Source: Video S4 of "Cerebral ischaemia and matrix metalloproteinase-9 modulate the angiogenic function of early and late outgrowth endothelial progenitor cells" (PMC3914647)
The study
The authors block the middle cerebral artery of mice to cause focal cerebral ischaemia, culture endothelial progenitor cells from the spleens, and test how ischaemia and the protease MMP-9 bear on what these cells do in culture. They compare wild-type and MMP-9 knockout mice, with sham-operated animals as controls.

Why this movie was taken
It is one of four films of an in vitro vessel-formation (Matrigel) assay, one per group: wild-type or MMP-9 knockout, control or ischaemic. This one shows late outgrowth endothelial cells (OECs) from MMP-9 knockout mice, taken 24 h after ischaemia, seeded on Matrigel matrix. Single greyscale panel, apparently unlabelled transmitted light, 100x. By the methods, imaging began 1 h after seeding, one image every 30 min up to 24 h; the file has 54 frames, slightly more than this gives, so exact frame times are unsure. No clock is printed. Scale bar 0.1 mm.

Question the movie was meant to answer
How do these cells behave on Matrigel over about a day, do they form vessel-like structures (complete rings, branching points), and if so, when and how do these change?

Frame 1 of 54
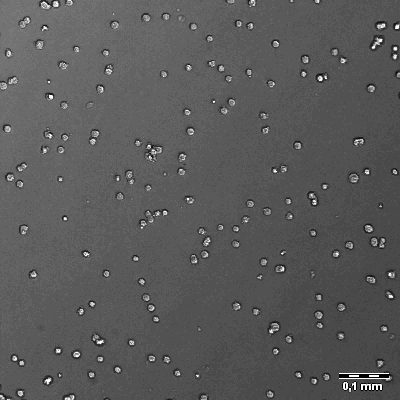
Late outgrowth endothelial cells, cultured from the spleens of MMP-9 knockout mice 24 h after cerebral ischaemia, have been placed on Matrigel, a gel of basement-membrane proteins rich in laminin and collagen IV. In other endothelial cultures, integrins grip this matrix, the cells spread and send out protrusions, and actomyosin pulls on the soft gel. Tension and guidance cues then draw neighbours into cords that meet at branching points and close into rings, usually within hours; later the cords thicken, retract or break. MMP-9 degrades basement-membrane components and can release matrix-bound growth factors, so the film asks how far ischaemia-exposed cells get without making their own. Matrigel may carry some proteases and growth factors itself.

At this point, probably about 1 h after seeding, the cells have not begun to build. Nearly all are round and refractile, most roughly 12–20 µm across, with no clear lamellipodia or elongated bodies, so they are at most weakly attached. They lie mostly singly, often tens of micrometres apart, with a few pairs and small clumps that probably settled together. Any network will therefore require cells to reach across gaps or migrate. Small fragments among them may be debris or dying cells; without a viability marker, roundness alone cannot separate unspread cells from dead ones.

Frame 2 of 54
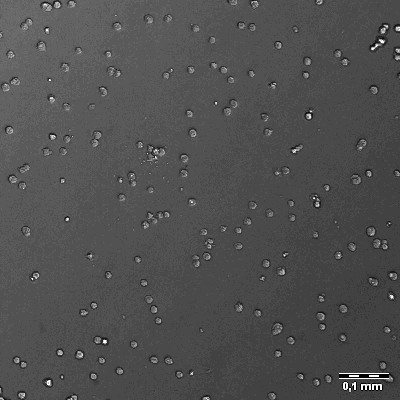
The cells are still at the attachment stage: nearly all stay round and keep their places relative to their neighbours, so they have settled on the gel but are neither crawling nor pulling on one another. Most look slightly duller and less refractile, which could mean early flattening against the matrix, but a small focus change would look the same, and no clear lamellipodia have appeared.

The exceptions are local. A bright cell with a small companion has left its site, and a similar pair now lies roughly 80 µm away. If it is the same pair, that is too far for ordinary crawling in about 30 min, so it was probably loose and drifted. Elsewhere a doublet has turned, and a two-lobed body lies where a round cell had been, from either shape change or an arriving clump. One clump is now surrounded by fine granules, and a few single cells look ragged, suggesting blebbing and fragmentation, probably death in part of the population. No cords or branches have formed.

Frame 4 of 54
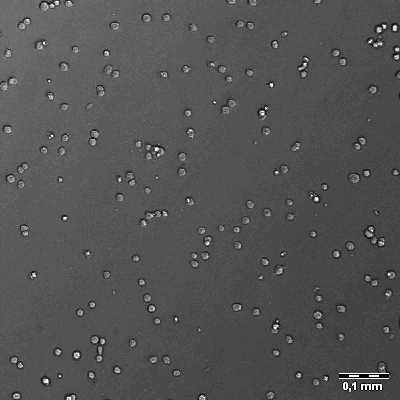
Most cells remain round and isolated, so network assembly has not started, but some now show signs of proliferation and motility. At four or more sites one large or two-lobed body gives way to two smaller round cells side by side. One single cell near the left edge of the field, roughly 19 µm wide, becomes two-lobed and then a pair. Division is the likely reading, though without a DNA marker, stacked cells sliding apart could look similar.

The bright cell with its small companion moves about another 70 µm in one interval, then meets a round cell and stays there while neighbours hold position. This weakens my drift explanation: at about 2 µm/min, fast amoeboid crawling is possible, perhaps by a leukocyte carried over from spleen culture.

Elsewhere, an elongated body now bridges the gap between round cells, perhaps an early extension or a passing motile cell. One very large cell has turned into a bright, lobed cluster of similar overall size, from blebbing, an irregular division or early death; shape alone cannot decide. No cords or rings exist.

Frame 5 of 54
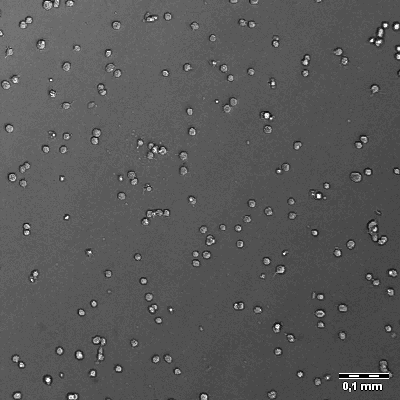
The first cells are now gripping and probing the gel, a step beyond passive settling, although most of the population remains round and in place. A few send out thin processes: one larger cell that was nearly smooth-edged now has a tapered process roughly 10 µm long, and another near the left edge has a similar one. These are probably actin-driven protrusions stabilised by integrin contacts, but they could also be retraction fibres; none clearly joins a neighbour.

In the cluster at right, a round cell appears to have become an irregular body about 30 µm long beside a bright neighbour, suggesting spreading or elongation. The slender body between cells at lower left persists but narrows, so it is less likely to be just a passing cell.

Another large cell becomes two-lobed within almost its original width, consistent with cleavage, though blebbing is possible. Near the top, a round cell becomes ragged and lobed within one interval, from strong blebbing, which can accompany division, or from early death. The very large lobed cell is compact again, so its blebbing was reversible. No cords or rings have formed.

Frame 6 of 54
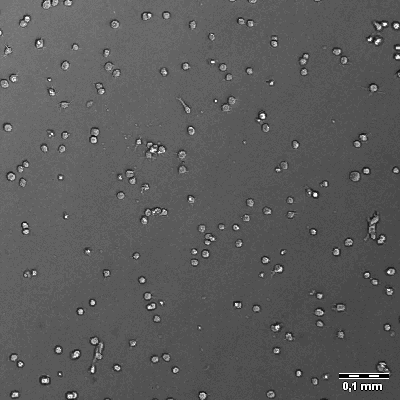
The cells are moving from probing the gel to polarising and linking up, though still only at a few sites. A cell in the upper centre that was round one frame ago has sent out a single tapered process, making it about 35–40 µm long. Such fast, one-sided extension suggests actin-driven protrusion, probably held by integrin contacts. Several other cells now bear fine spikes, some at opposite ends, as if setting up an axis.

In the cluster at right, the irregular body has stretched into a chain roughly 60 µm long, apparently joining the slender body that lay just above it. At lower left, a round cell elongates and the bridging body now reaches the round cell below, forming a similar chain. These are the first cord-like links, probably aligned by tension, although true junctions cannot be seen. No branching network or ring exists.

The ragged cell near the top now lies as two smooth lobes side by side. A division with heavy blebbing is therefore likelier than death, though reversible blebbing of one cell remains possible.

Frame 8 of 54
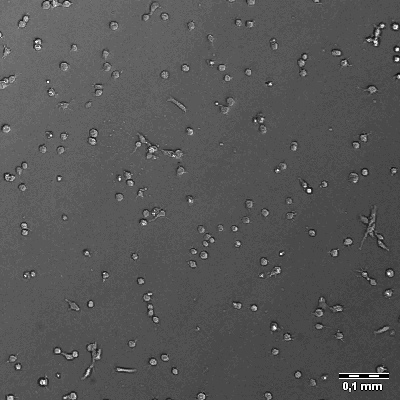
The cells have entered a wave of polarisation, and separate short links are turning into small branched groups. Over about an hour, several round cells become spindles 30–45 µm long, including two near the lower-left chain. The tapered cell in the upper centre stretches to about 45 µm as its rounded body flattens into the spindle, supporting true spreading rather than retraction fibres.

Contact seems to guide some of this. A cell from the left-central cluster first reaches a round neighbour, then lies against it with a gap behind, so it probably gripped ahead and released its rear. In the cluster at right, the chain lengthens to roughly 90 µm while adjacent cells elongate and join its sides, making the clearest early branching point. Pairs and trios elsewhere also join by processes.

Most cells, especially in the lower centre, remain round, and no ring has closed. These first steps evidently do not require the cells' own MMP-9, though other proteases or Matrigel factors may contribute.

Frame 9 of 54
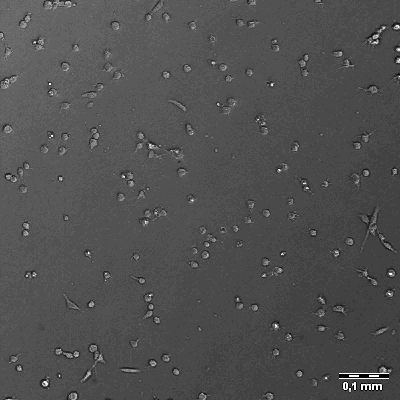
The cells are still polarising, but their shapes and contacts prove reversible, so the system is testing links rather than only adding them. At upper left, a cell from a round pair becomes a spindle about 30 µm long and lies apart from its partner. Toward the lower left, an existing spindle stretches to roughly 50 µm, and at right a large round cell grows tapered processes.

In the left-central cluster, fine processes now appear to span the gap to the neighbouring pair, while a spindle at the cluster's edge rounds up again. In the lower-right trio, one cell has shortened and its contacts look broken. Actomyosin tension probably pulls weak adhesions free, although true junctions cannot be seen.

Proliferation probably continues: single bodies become pairs at several sites, and a left-central doublet becomes three cells. The right-hand branched group persists, with its side cells extending outward, but no ring has closed and many cells remain round.

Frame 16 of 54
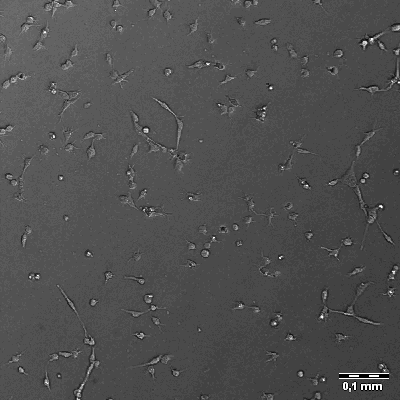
The cells have moved from testing contacts to building cords, as separate spindles join end to end and tension probably straightens them. Over about 3.5 h, a doublet beside the left-central cluster elongates, meets the upper-centre spindle and anchors to the cluster below. The resulting curved cord then becomes two straight segments with a kink at their junction, as expected if actomyosin pulls between anchored points. Another cord forms the opposite arm, but the top remains open, so this is not a ring.

At lower left, a spindle lengthens until it meets the existing chain, making a cord about 240 µm long. The right-hand group gains a broad, flattened cell that links it to cells above, and a new branched structure assembles at lower right. Links still fail: one upper-left chain breaks before its cells regroup.

Division continues among cells that have already spread. At upper right, a cell with processes at both ends rounds up, cleaves and re-spreads within about 1.5 h, then joins its neighbour in a line. This is strong evidence for mitosis even without a DNA marker. Many formerly round cells now bear processes, so delayed spreading rather than death explains much of the earlier roundness. Lacking their own MMP-9 does not prevent cords or branching points.

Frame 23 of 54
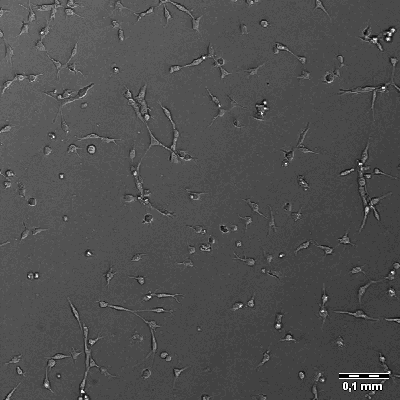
The cells are now remodelling cords as well as adding to them, and tension probably drives both the consolidation and the losses. In the right-hand group, the broad, flattened cell first narrows into a spindle. The group then shortens abruptly, within a single interval, into a compact cord of bunched cells. Cells at its ends soon extend again, so this looks like contraction and re-anchoring rather than death.

In the left-central structure, the left arm first recruits cells above it and reaches about 200 µm, then its top end retracts by roughly a third in one interval. A cell with three processes links the left arm, the base of the right arm and the cluster below, making a clear branching point from about frame 18. The top stays open, so no ring has closed. Lower-centre spindles join into a new branched cord, while the lower-right branched structure separates and an upper-right chain draws into bright, rounded bodies.

Proliferation continues too: beside the lower-centre cord a flattened cell rounds up, stays round for about an hour and becomes a pair. Beside the upper-left island, another spread cell rounds up smoothly and stays round for the last 3 h, at times with a bar across it, as if held in mitosis. Without their own MMP-9, these cells make branches but keep exchanging contacts, and the network remains in separate islands.

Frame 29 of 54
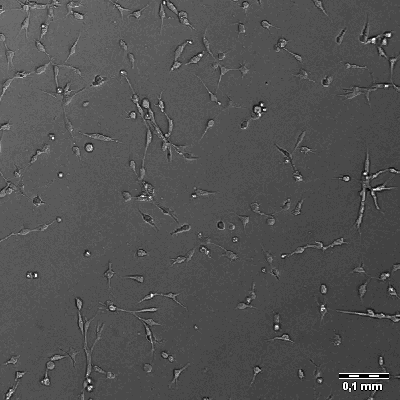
The cells are consolidating and merging their islands, and much of this works end to end. Right of centre, three neighbouring spindles touch within one frame, draw into a chain and over the next few hours take in a small bright cell at one end, reaching about 130 µm. At far left another chain forms, and at upper left two cell groups meet at a new branching point, enlarging that island.

The left-central structure shows the opposite outcome. Its three-armed cell loses the lower link and is drawn up against the left arm; what is probably the same cell then re-extends downward as a long spindle and reconnects that arm to the cluster below. The two arms draw together, so the open loop narrows toward a slit instead of rounding out into a ring, probably because contractile cells pull the arms together and adhere along them.

In the right-hand group, one side cell rounds up and loses contact while the top cell elongates again. The upper-centre chain breaks up. At upper right, cells re-extend from the bright cluster, so those rounded bodies were at least partly alive. The smooth round cell beside the upper-left island has still neither divided nor re-spread, about 6 h after rounding up. No clear ring exists.

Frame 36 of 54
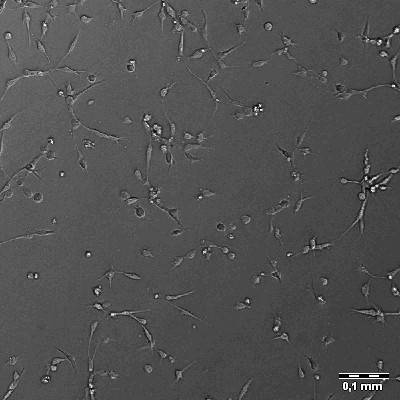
The cells are still gaining connections, but contraction now undoes one of the larger structures, so the network turns over rather than maturing. In the left-central structure, the long upper arm shortens and then collapses within about an hour into bright, rounded cells, while the spindle linking it to the cluster below holds. Tension probably pulled its upper anchorage free; one of its rounded cells soon becomes two, so some of the brightness may be division. The old loop is lost, but the surviving right arm now sides a wider one, about 100 µm across, between it and a long thin strand from the upper centre. This loop is open at the top.

Elsewhere, a spindle joins the lower side of the upper-left island early and stays, making a stable branch. The round cell beside it, rounded for about 7 h, breaks into a granular cluster, probably apoptosis after a stalled mitosis; in cancer cells, prolonged mitotic arrest can end this way [PMC5278668]. Near the centre, another cell rounds up with a bar across it and splits into small round bodies within about 1.5 h, a likely division.

At lower left, the tall cord briefly links to the lower-centre branched cord, then separates. The right-hand group's lower end splits and extends toward the chain right of centre, which has shortened to about 90 µm; they nearly touch, but a junction is unclear. No ring has closed.

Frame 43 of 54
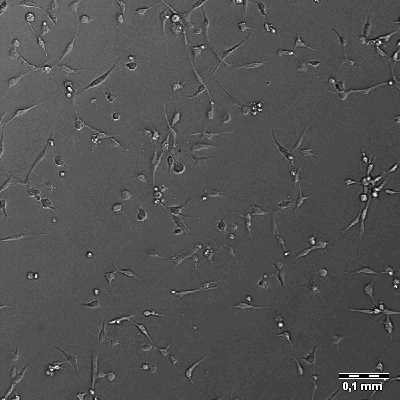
The cells keep replacing lost links, and for the first time one small ring comes close to closing. In the upper centre, cords from the group above, a triangular cell and a long spindle surround a space roughly 60 by 85 µm between about frames 41 and 43; any remaining gap is only a few micrometres, too small to tell contact from near-contact. The wider loop beside the left-central structure meanwhile comes apart at its lower right.

In the upper-left island, the hub cell rounds into a bright, lobed cluster, possibly dying, and the link to the lower branch breaks early. A thin process soon restores it, apparently from the base of a second spindle at the hub, which stretches to more than 100 µm. Adhesion and actin-driven extension evidently still repair gaps. In the upper centre, spindles join end to end with the group above, making a cord about 250 µm long, although one of its cells rounds up and stays round.

Against this, the upper-right chain separates, and the far-left cord sheds side cells until mainly one long spindle remains. The tall lower-left cord and its branched neighbour repeatedly join and loosen. The right-hand group comes within about 10 µm of the chain near it, then draws back without a visible junction.

Division continues: near the centre a round cell becomes two that re-spread, and at upper right a cell that had stayed round for about 4 h finally becomes a pair.

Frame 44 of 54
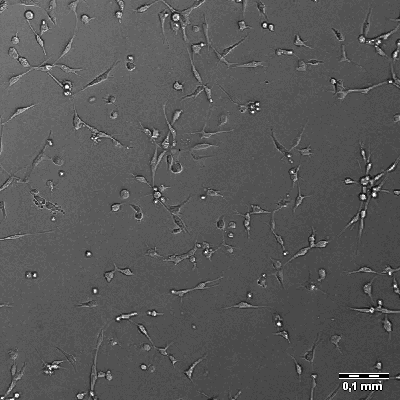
The cells are losing and making contacts at the same time, and both the small ring and the repair I described have given way. In the upper centre, the spindle that closed the ring's top pulls about 25 µm away from the cord above, and the link to the triangular cell also thins or parts. Tension on weak end-to-end contacts probably opened it, so any closure lasted only about an hour.

In the upper-left island, the thin process to the lower branch has parted. The rounded cell at the branch's bend flattens into a wedge, with a short process still pointing toward the gap, so its far anchorage probably slipped under tension. The bright, lobed hub stays in place, while its link to the upper branch becomes thicker and straighter, as if that side now carries the load.

Below this island, two cells flatten into a ragged, granular body and lose touch with the spindle above, suggesting blebbing and possibly death. That spindle instead gains a thin contact with a nearby round cell. Right of centre, neighbouring cells appear to reconnect by short processes, whereas the upper-centre cord shortens at its lower end.

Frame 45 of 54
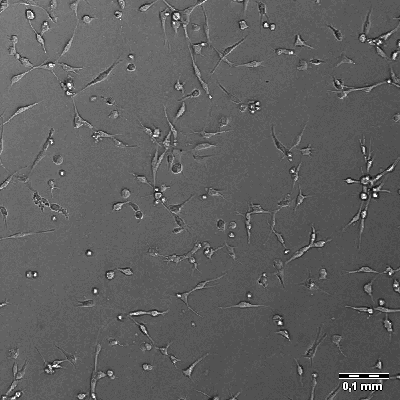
The cells are still trading one contact for another, and several swaps happen within this single interval. In the lower-centre branched cord, a bright elongated cell joins the neighbouring doublet into one straight segment, leaving a small bright body behind. Next to it, the upper cell of the tall lower-left cord pulls back roughly 20 µm and leaves a thin strand along its former path, probably a retraction fibre. Its front anchorage therefore probably gave way while its rear stayed attached.

In the upper-left island, the lower branch reaches back to the hub, but farther along it splits into separate cells, so a repair at one end coincides with failure at the other. The spindle below loses its new contact with the round cell. A left-central pair links by a short process, whereas a pair below it barely holds as one cell rounds up. Near the centre, a cord's end cell sends out a long new process, so protrusive activity persists. No clear ring has closed.

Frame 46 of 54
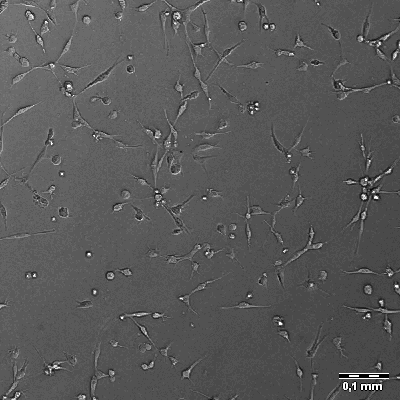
The cells are again repairing some links while releasing others, and this time several repairs hold together as continuous chains. At upper right, two neighbouring spindles stretch toward each other and meet, and the lower one also reaches the cord below, so a bridge of roughly 120 µm appears in one interval. In the upper-left island, the lower branch that had split rejoins into one run of cells, while the lobed hub tightens into a compact body. The small upper-centre ring may also regain contact, at the limit of what can be resolved. At lower right, a bright cell leaves a cord and the spindles on either side stay connected.

Other cells let go: near that cord a tapered cell withdraws its processes and becomes round, from detachment or possibly mitotic rounding. The straight lower-centre segment loosens at one end.

Of the two ragged cells below the upper-left island, one now looks smooth and round and has moved apart, so its blebbing was probably reversible. The other stays lobed and granular and could still be dying.

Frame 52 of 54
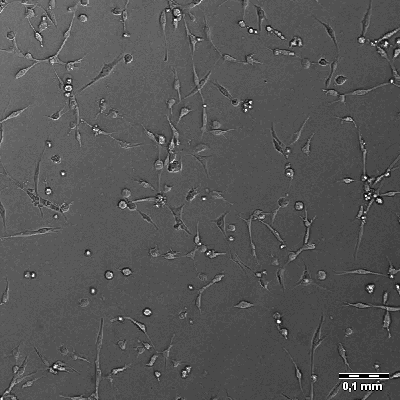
The cells are still remodelling rather than stabilising: new cords form over about 3 h, but others come apart. At far left, a process from outside the field, the granular body and the round cell beside it line up into a chain roughly 150 µm long with a side spindle, making a new branching point. Because part of this chain is ragged and blebbing, it may be weak from the start. Late in the interval, the right-hand group's upper cells join end to end and reach another spindle above.

Right of centre, elongated cells and a round cell now surround a space of about 60 by 80 µm. A thin strand bridges most of its lower side, but a gap of roughly 10 µm remains between the round cell and the cell at the top, so this is a near-ring rather than a ring. The small upper-centre ring is open again.

The tall lower-left cord extends again, while its branched neighbour loses its straight segment as a cell there rounds up and stays round. In the upper-left island, the repaired lower branch loosens at its bend.

In the left-central structure, a linking spindle abruptly becomes round, with a bar across its middle and thin strands still anchoring both ends. This suggests mitotic rounding with a metaphase plate, unconfirmed without a DNA marker. Some cord-bound cells may therefore still divide, and rounding there need not mean death.

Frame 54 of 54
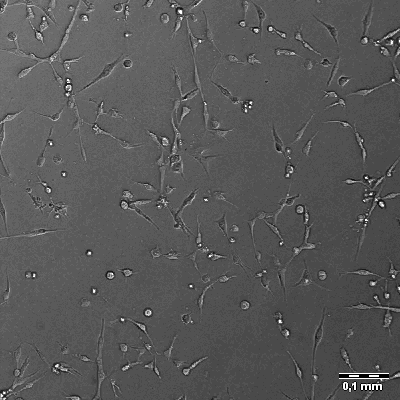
The cells end the film still exchanging links, with division and probable death continuing among them. In the left-central structure, the rounded cell with the bar gives way to two stacked bodies, then to elongated segments that restore the link. This supports mitosis within a cord, followed by daughter spreading. Beside it, a large round cell also becomes two bodies. A lower-centre spindle rounds up, possibly to divide.

At far left, the new chain holds for one frame, then parts between its ragged, granular bodies while its side spindle shortens and detaches, erasing that branching point. Death of these cells is likely, though a neighbour that looked similar earlier became smooth again. The upper-right bridge breaks too, and the right-hand group loses its cord above as cells in its lower part become fragmented. Against this, bright, lobed cells at upper right and lower centre re-spread into spindles.

Right of centre, the near-ring keeps its shape and its top gap shrinks to about 5 µm, but it still cannot be called closed. Without their own MMP-9, these cells make cords and branching points yet end without a stable ring; one film alone cannot give the cause.

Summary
OECs on Matrigel build cords by gripping the gel, polarising and joining neighbours, while tension, presumably from actomyosin, straightens the links and also breaks them. At 30 min per frame the film would run from about 1 h to 27 h after seeding, so times are approximate. The cells began round and mostly single. Thin processes appeared at about 3 h (frame 5), and the first chains at about 3.5 h (frame 6). Polarisation spread and small branched groups formed by about 4.5 h (frame 8). Long cords were present by about 8.5 h (frame 16), and clear branching points by about 9.5 h (frame 18). From then on, islands merged, contracted and lost links; one large open loop had collapsed by about 18–19 h (frame 36), and a small ring nearly or briefly closed at about 21–22 h (frames 41–43). Repair, loss and division continued to the end, with some rounded cells fragmenting. By frame 54 many cells were spindle-shaped, but their cords remained in separate islands.

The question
MMP-9 knockout OECs from ischaemic mice do form vessel-like cords and branching points: chains by frame 6, the first branched groups by frame 8 and clear branching points by frame 18. They form no stable ring. One small upper-centre ring, about 60 by 85 µm, was closed or within a few micrometres of closing at frames 41–43, open by 44, perhaps closed again at 46 and open at the end. The left-central loop (frames 16–29) narrowed and collapsed by frame 36, and the near-ring right of centre (frames 50–54) kept a gap of about 5–10 µm. Structures changed through end-to-end joining, contraction, breakage and repair.

The companion films differ clearly. Both wild-type groups link into networks spanning the field, with closed rings by about frames 16–20, and control knockout cells build long cords and at least one ring. As cells join there, separate cell groups fall from roughly 80–90 to about 20; here they fall only from about 113 to 88, although this film starts with the most cells. Low density is therefore an unlikely cause. In these films neither the knockout alone nor ischaemia alone blocks network building, so the combination may matter. In human late-outgrowth progenitors, silencing MMP-9 or MMP-2 reduced stimulated migration and tube formation [PMC6333344], which fits a role for the protease. But this is one film per group and the control knockout cells were already more spread at the start, so replicates and counts are needed.

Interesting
1. Cells keep dividing while they build. Spread cells round up, cleave and re-spread (frames 13–16, 35–41), and a linking spindle does so inside a cord (frames 52–54). HUVECs on Matrigel showed minimal proliferation [PMC3013101], so these cells may be less committed to network building, or simply cycling at seeding. Confidence is high that divisions occur and low about the reason. A live histone reporter, with and without a division blocker, would test whether division hinders linking.

2. Some rounded cells stay round for hours. One spread cell rounded at frame 17, showed a bar at times, and fragmented about 7 h later (frame 32); another divided after about 4 h (frames 35–43), and others were still round at the end. Stalled mitosis followed by death is one explanation; loss of adhesion is another. Confidence is high for the delay and moderate for mitosis. A histone reporter with a live caspase dye would separate them. Other ragged cells recovered (frames 5–6, 46), so shape alone would overcount death.

3. Cords shorten abruptly, within 30–60 min (frames 20–21, 31–33), suggesting that tension can exceed anchorage. In other cells on Matrigel, myosin-driven contraction makes narrow clusters break and retract [PMC6834294]. Weak adhesion, a soft gel or altered matrix processing could explain why it wins here. Confidence is moderate for tension and low for the cause. Traction imaging, mild myosin inhibition and adding back MMP-9 would distinguish these.

